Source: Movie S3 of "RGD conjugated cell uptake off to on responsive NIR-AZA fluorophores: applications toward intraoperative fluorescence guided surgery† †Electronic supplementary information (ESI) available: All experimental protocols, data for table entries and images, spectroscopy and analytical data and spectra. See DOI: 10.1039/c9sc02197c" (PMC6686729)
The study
The authors make NIR-AZA dyes joined to integrin-binding RGD peptides or to PEG. Some are designed to emit more strongly in acidic surroundings; compound 10, joined to the iRGD peptide, is an always-on control whose emission does not change between pH 7.2 and 4.5. They test the dyes in solution, in live cells and in tumour-bearing mice.

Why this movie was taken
It is listed as a live video of large acidic vesicle (LAV) imaging with 10. The cells should be live MDA-MB 231, a metastatic human breast cancer line whose invasiveness the paper links to LAVs. In the paper's live imaging, cells were kept at 37 °C and 5% CO2 on a widefield microscope with dye at 1–5 µM. Single greyscale panel: brightness is taken to be NIR fluorescence of 10. 40 frames; frame interval and time after dye addition are not stated. The white bar is unlabelled (20 µm in the related figures). Movie S1 also shows 10, so the match is not certain.

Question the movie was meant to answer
Where in the live cells is the dye's fluorescence found, and how do the labelled structures and the cells behave over time?

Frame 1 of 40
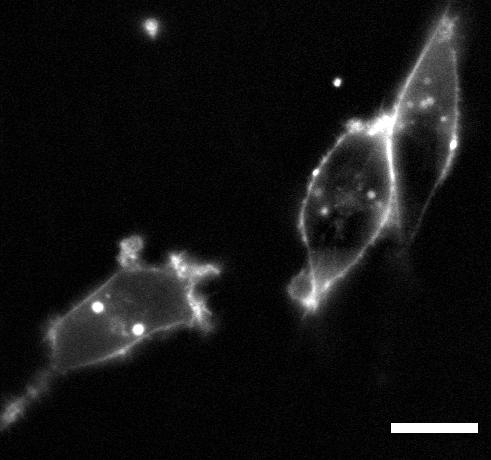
These are probably MDA-MB 231 breast cancer cells, which carry αvβ3 and αvβ5 integrins at the surface [PMC11174088]; such integrins grip matrix and steer migration. Compound 10 carries iRGD, a peptide known to bind αv integrins [PMC3753659], so the cell may take up integrin and dye together into endosomes that mature and acidify, some perhaps becoming the large acidic vesicles in which these cells digest swallowed matrix. Integrin need not be the only route: RGD, control-peptide and PEG versions of related dyes stained the membrane and entered vesicles of this cell line alike [PMC11174088]. Because 10 is always on, its brightness reports where dye has accumulated and says nothing about pH; the movie asks where it goes and how those compartments and the cells behave.

Dye already sits in two pools. The plasma membrane is outlined in all three cells, brightest where the two neighbours press together, probably because two membranes lie side by side there, and in the lone cell's irregular protrusions, where folded, ruffling membrane packs more dye into the same area. Uptake has also begun: the lone cell holds two intensely loaded round vesicles, about 3 µm across if the bar is 20 µm, large enough to be LAV candidates, while the paired cells hold smaller, dimmer puncta. The lone cell's ruffled end opposite a thin tail suggests front–rear polarity, though one frame cannot show migration. The faint interior haze may be out-of-focus membrane rather than cytosolic dye.

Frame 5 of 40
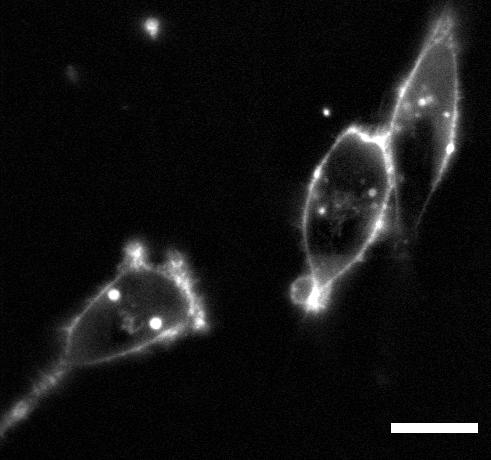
The lone cell is pulling its rear toward the ruffled end, which supports the polarity suggested earlier. Its trailing shoulder and both large vesicles shift forward by roughly 4 µm (if the bar is 20 µm), while the front makes no net advance: the longest protrusion folds back and the ruffles merge into a denser rim. Another ruffle spreads from the flank and then collapses against it. This fits actin-driven protrusions that fail to hold while myosin probably contracts the rear, though dye shows neither protein.

The two vesicles stay separate, round and similar in size, and a faint perinuclear network moves forward with them, so bulk movement of the cell body explains most of their travel better than independent motor transport. There is no sign of fusion.

Between the paired cells, the doubled membrane loses brightness and two edges become distinguishable along its lower part, so the contact is probably loosening, although a focus shift could contribute. Their smaller puncta shift only locally.

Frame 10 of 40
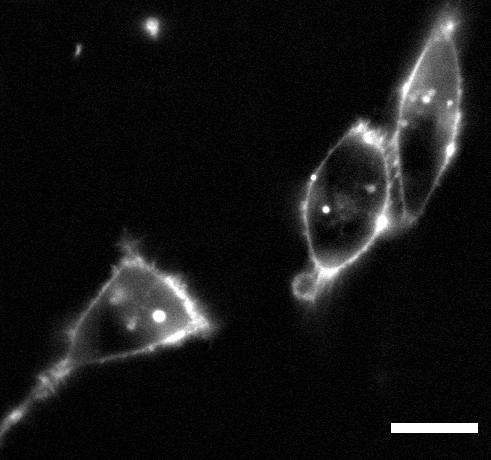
One of the lone cell's two large vesicles abruptly drops out of sharp view. The vesicle near the flank is round and intense through frame 5, slightly smaller in frame 6, then a diffuse patch at the same spot from frame 7 to frame 10, while its partner stays sharp. A particle stuck to the dish keeps its width, so the whole field has not gone out of focus; the vesicle probably moved in depth. Rupture, perhaps light-induced, or fusion with the nearby plasma membrane remains possible. It did not merge with its partner. The cytoplasm also turns hazier around a darker, probably nuclear, area, which could be released dye or a change in cell height. Because 10 is always on, a pH change should not cause the dimming.

This cell's front also reorganises: broad ruffles flatten into a straighter rim, and a protrusion at one corner persists from frame 7, making the cell more wedge-shaped.

The paired cells do separate, confirming the loosening: a gap opens, crossed by fine strands that resemble retraction fibres. The rounder cell shortens by drawing in its lower tip, leaving a hollow bleb about 6 µm across still attached by fine fibres, while its upper end ruffles.

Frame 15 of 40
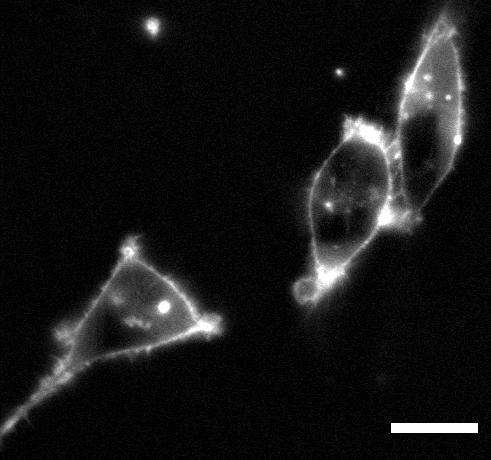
The rounder cell's brightest vesicle now blurs, much as the lone cell's did. It stays round and intense through frame 14, then in frame 15 loses its crisp outline and about a quarter or more of its signal without leaving its place, about 4 µm inside the cell edge. Fusion with the plasma membrane is therefore unlikely; a small move in depth would fit, and partial leakage cannot be excluded. Around the gap, fine strands still tether this cell to its neighbour, while its upper ruffle thickens and a sheet spreads beneath the neighbour's lower tip, so separation is incomplete. Its withdrawn lower end also creeps back toward the hollow bleb from frame 13.

The paired cells together are about a fifth brighter than in frame 1 over an almost unchanged area, so they are probably still collecting dye.

The lone cell keeps its remaining large vesicle, which moves about 2 µm forward. Beside the dark, probably nuclear, area, a compact patch stretches into a beaded, tubule-like chain, perhaps endosomes tubulating or lining up along microtubules. Its front rim thins as ruffling concentrates at the two corners, and a new ruffle appears at the rear shoulder from frame 13, so protrusion is not confined to the front.

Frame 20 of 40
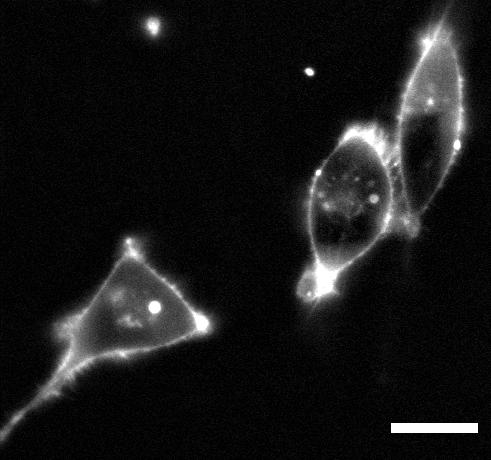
The lone cell gives up ground at its leading corner. The ruffle there holds through frame 18, then collapses into a dense knob, drawing the corner back about 2–3 µm (if the bar is 20 µm), and its large vesicle drifts a similar distance inward without losing dye. The beaded chain beside the nucleus shifts shape but keeps its length, so it is a lasting structure rather than a passing tubule.

Two vesicles favour movement in depth over leakage. The lone cell's diffuse flank patch condenses into a round spot by frame 18 and blurs again. In the rounder cell, a vesicle beside the neighbour, faint since frame 1 and almost lost in frames 14–15, becomes distinct and round from frame 16. It is not the vesicle that blurred in frame 15, which stays dim and soft on the opposite side of the cell. Puncta also emerge around that cell's centre, perhaps by rising into the focal plane.

The rounder cell's sheet beneath its neighbour thins and shrinks to a small lobe after briefly trailing a streak, while strands still bridge the gap: detachment continues, incompletely. At its opposite end, membrane piles up brightly against the hollow bleb.

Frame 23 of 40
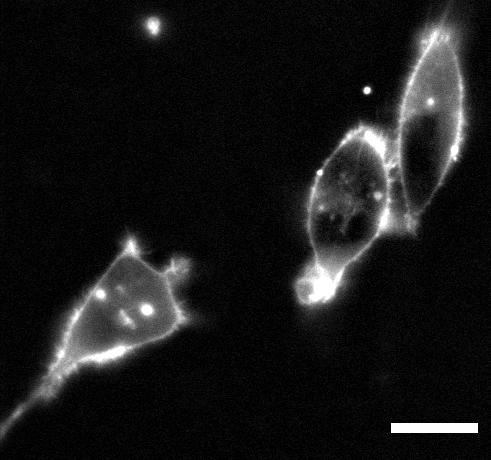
The lone cell's missing vesicle returns intact, which makes rupture unlikely. The diffuse flank patch persists through frame 22, then sharpens within about 1 µm of the same spot into a bright round vesicle in frame 23, almost as intense as before it blurred. One frame is probably too short to refill it, so the vesicle more likely moved in depth and came back. Its partner and a particle stuck to the dish stay equally sharp, which argues against a focus shift of the whole field. The beaded chain beside the nucleus draws together into a compact cluster from frame 22.

This cell is also shifting where it protrudes. Its leading corner withdraws about 5 µm (if the bar is 20 µm) and its dense knob disperses, while a new ruffled protrusion emerges between the two front corners in frame 22 and extends by frame 23. The rear shoulder ruffle flattens along the flank, membrane thickens on the opposite edge, and the lasting vesicle drifts about 2 µm rearward, so its polarity is not firmly fixed. The cell interior turns hazier over the nucleus, perhaps because the shortening cell is growing taller.

The paired cells remain tethered; the rounder one's upper ruffle concentrates toward its neighbour.

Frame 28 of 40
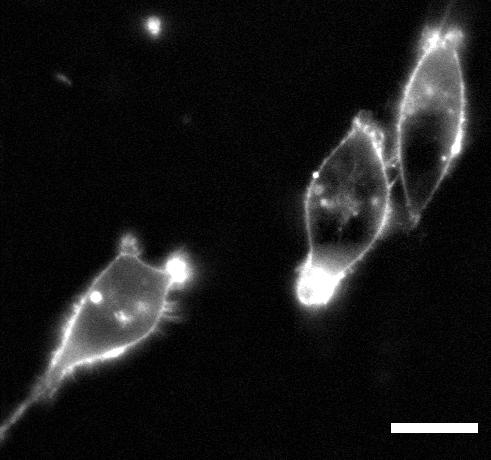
The lone cell is giving up its old leading corner. The corner rounds back by about 5 µm (if the bar is 20 µm), leaving fine spikes that look like retraction fibres. The newer ruffle expands into lacy folds by frame 25, then compacts into a dense knob by frame 28, probably stacking membrane. It has not pulled the cell forward, so this is another unproductive protrusion. Dye is still arriving overall: the paired cells have gained about 30% since frame 1 and the lone cell slightly more, though a thicker cell would also look brighter.

This cell's more central vesicle blurs in frame 24 and stays a faint patch, while its flank partner remains sharp. The slender neighbour's vesicle does the same in frame 28. These staggered losses favour individual vesicles moving in depth over a whole-field focus shift, although leakage cannot be excluded until they return.

The rounder cell extends its ruffled upper end about 2 µm. At its lower end, membrane piles into an intense mass that wraps the hollow bleb, which still shows as a dimmer disc inside the glare. Its sheet beneath the neighbour withdraws, leaving strands as tethers, while the neighbour's pointed top broadens into two ruffled lobes.

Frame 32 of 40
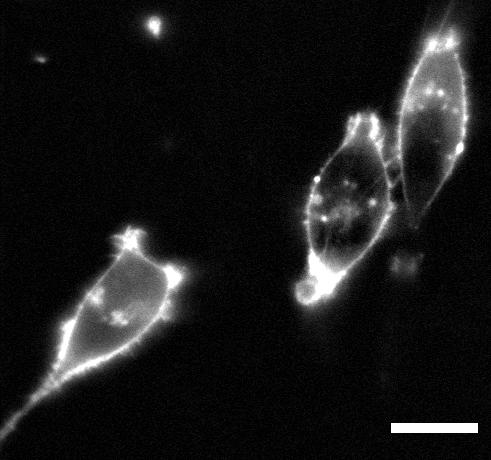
The lone cell shifts its protrusive activity from one front corner to the other. The dense knob shrinks steadily from a round mass to a small wedge, while the opposite corner's ruffle grows brighter and spiky, and the retraction fibres shorten into a low ruffle. Since the front still barely advances, probably actin-driven folding is relocating without lasting adhesion. Membrane also bulges at the rear shoulder from frame 31.

This cell's flank vesicle stays compact through frame 30, elongates in 31 and is an irregular patch by frame 32, leaving neither large vesicle sharp. Puncta in the paired cells sharpen over the same frames, but a particle stuck to the dish does not change, so vesicles or cell height are moving rather than the focus. In the rounder cell, two vesicles touch in frames 29–30 and part by about 2 µm in frame 31 without fusing, beside a larger vesicle, about 2.4 µm across, at the outer edge.

The rounder cell's bright lower mass begins to disperse, clearing its hollow bleb. Its upper ruffle rises into a two-horned cup on a narrow neck. The lobe at its neighbour's lower tip disappears, but the tethers persist, and from frame 31 a small ruffled patch appears about 6 µm beyond that tip.

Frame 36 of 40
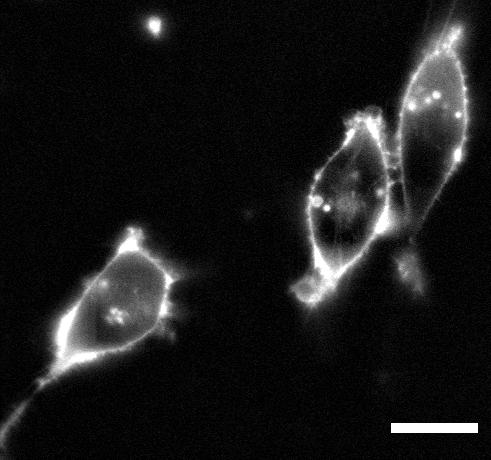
The lone cell is drawing its rear into the body: its base rounds up, both rear shoulders thicken and the tail's neck narrows to a thread by frame 36, probably as myosin contraction pulls against a tail that is still attached. The front still gains little. Its spiky corner balloons in frame 33 and compacts into a cap, while the opposite knob thins and ruffling moves onto the flank. The interior haze falls by frame 36 and the dark, probably nuclear, area shows again, perhaps as the cell flattens.

The cluster beside this nucleus, which grew out of the beaded chain rather than from a large vesicle, resolves into small puncta. The flank vesicle leaves only a dim spot after briefly tightening in frame 33; fragmentation is possible, but so is movement in depth. In the paired cells, puncta sharpen into round vesicles, some 2 µm or more across, again without visible fusion.

The rounder cell spreads a bright sheet back toward its neighbour's lower tip from frame 33, so its withdrawal was not final. The patch below that tip enlarges and appears joined to it by a fine strand, probably a ruffling tail end rather than debris. The neighbour's upper lobes merge into a pointed protrusion.

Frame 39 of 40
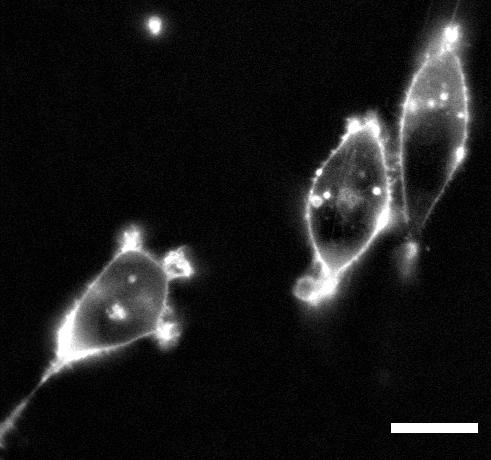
The lone cell builds two new protrusions at its front while its body barely advances. A ruffle balloons faintly from one corner in frame 37, brightens in 38 and folds into a cup-like ring by 39, as the opposite corner's knob enlarges. Actin probably drives this folding; a cup could engulf fluid and dye, but no closure or uptake is visible. The rear remains gathered and its tail attached.

A vesicle appears near this cell's front in frame 38, while the flank patch stays diffuse, so it more likely came into focus than travelled from there.

The rounder cell's smaller vesicle moves about 3 µm along the cell (if the bar is 20 µm) past a larger, nearly stationary one, suggesting motor transport rather than bulk flow. Two of its neighbour's vesicles nearly touch in frame 38, then separate without fusing. The neighbour's lower patch shortens toward its tip, supporting a retracting tail, and its upper protrusion condenses into a knob.

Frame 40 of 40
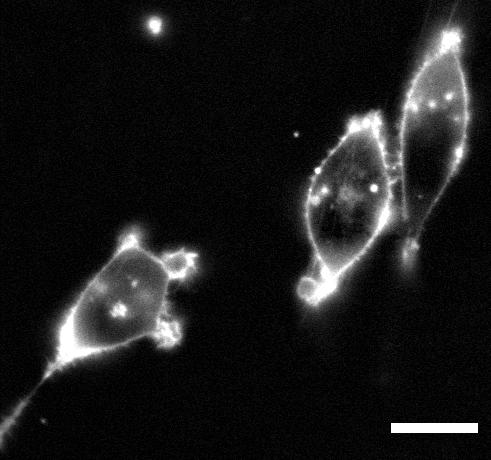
The lone cell opens its newest protrusion instead of sealing it. The ring's hollow widens to about 4 µm (if the bar is 20 µm) inside a spiky rim, which weakens the macropinocytosis idea raised at frame 39. The hazy interior would also fit a bleb topped by ruffles. The compact knob at the neighbouring corner unfolds into lacy ruffles, while the third protrusion subsides into a low wedge. Actin remodelling is probably still relocating without lasting adhesion, since the body and its attached tail hardly move.

This cell's central cluster stays compact and its front vesicle dims. The rounder cell's two vesicles near its outer edge blur while the one opposite stays sharp, so individual movement in depth is likelier than whole-field defocus. Fine tethers still link the pair, and the slender neighbour's tail tip shortens slightly.

The movie ends with dye still at the plasma membrane and in discrete vesicles, and with each cell group about 40% brighter than at the start, about twice the gain of a particle stuck to the dish. The cells have therefore probably kept collecting dye throughout. Vesicle fusion was never clearly seen, and neither acidity nor invasion was tested.

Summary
Compound 10, an always-on dye carrying iRGD, marks the plasma membrane and discrete vesicles of these presumed MDA-MB 231 cells in frame 1, so initial binding and uptake precede the movie. Both cell groups become about 40% brighter by the end, about twice the gain of a particle stuck to the dish, so they probably keep collecting dye. Times are frame numbers because the interval is unstated; a companion movie of compound 2 runs at 30 s per frame, and if that held here the movie would last about 20 minutes.

The lone cell draws its rear forward by frame 5 and becomes wedge-shaped by frame 15. It then withdraws its leading corner (frames 18–28) and gathers its rear around a still-attached tail (frames 32–36). It keeps raising ruffles, probably actin-driven, at changing sites, including a hollow, spiky one in frames 39–40, but its front gains no lasting ground. The paired cells part between frames 5 and 10 yet stay linked by fine strands to the end.

Large vesicles blur and sharpen at different times while the stuck particle stays equally sharp. The lone cell's flank vesicle, lost around frame 7, returns in frame 23, favouring movement in depth over rupture; it blurs again from frame 31. Its more central vesicle blurs in frame 24 and never sharpens again. The cluster of puncta seen beside the nucleus by frame 36 grew from a beaded chain, not from either large vesicle. Vesicles touched and parted (frames 29–31 and 37–39), but fusion was never clearly seen.

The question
The movie answers this partly. Location is clear: dye outlines the plasma membrane, is brightest in ruffles and folds, and fills round vesicles up to about 3 µm across if the bar is 20 µm (frames 1, 15, 23, 36, 40). The large dark, probably nuclear, areas exclude it. Cell behaviour is also clear: repeated ruffling, rear contraction and incomplete separation, with little net migration.

Vesicle behaviour is less certain. Some travel with the cell body (frames 1–5) and one moves past another (frames 36–39), but movement in depth limits tracking. Because 10 reports dye whatever the pH, the movie cannot show that these vesicles are acidic or that they promote invasion. Nor can it show that integrins bring the dye in: in other work on this cell line, RGD, control-peptide and PEG versions of related dyes stained the membrane and entered vesicles alike [PMC11174088].

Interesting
First, the lone cell keeps relocating ruffles without advancing (frames 5, 23, 28, 40). Its adhesions may fail to mature, possibly because iRGD occupies integrins, or its tail may hold it back. The pattern is clear, the cause speculative. Compare dye with and without RGD, imaging paxillin and actin.

Second, strands connect the paired cells from frame 10 to 40. They could be retraction fibres left at old contacts or, less likely, open tunnelling nanotubes. I am confident they persist, but not of their type. Label actin and cadherin, and test whether a cytosolic dye crosses from one cell to the other.

Third, the rounder cell keeps a hollow, membrane-bounded swelling about 6 µm across at its lower end throughout, even while bright membrane wraps it in frames 21–31. In other cells, blebs usually retract within minutes, so this could be a stalled bleb lacking a contractile cortex, or a detached vesicle stuck to the surface. Another movie from the same paper, probably the z-stack of 10, shows rounded cells carrying hollow, membrane-outlined lobes, which fits a bleb. I am fairly sure it is one lasting structure. Timed three-dimensional imaging with actin and myosin markers, plus photobleaching to test membrane continuity, would distinguish these.

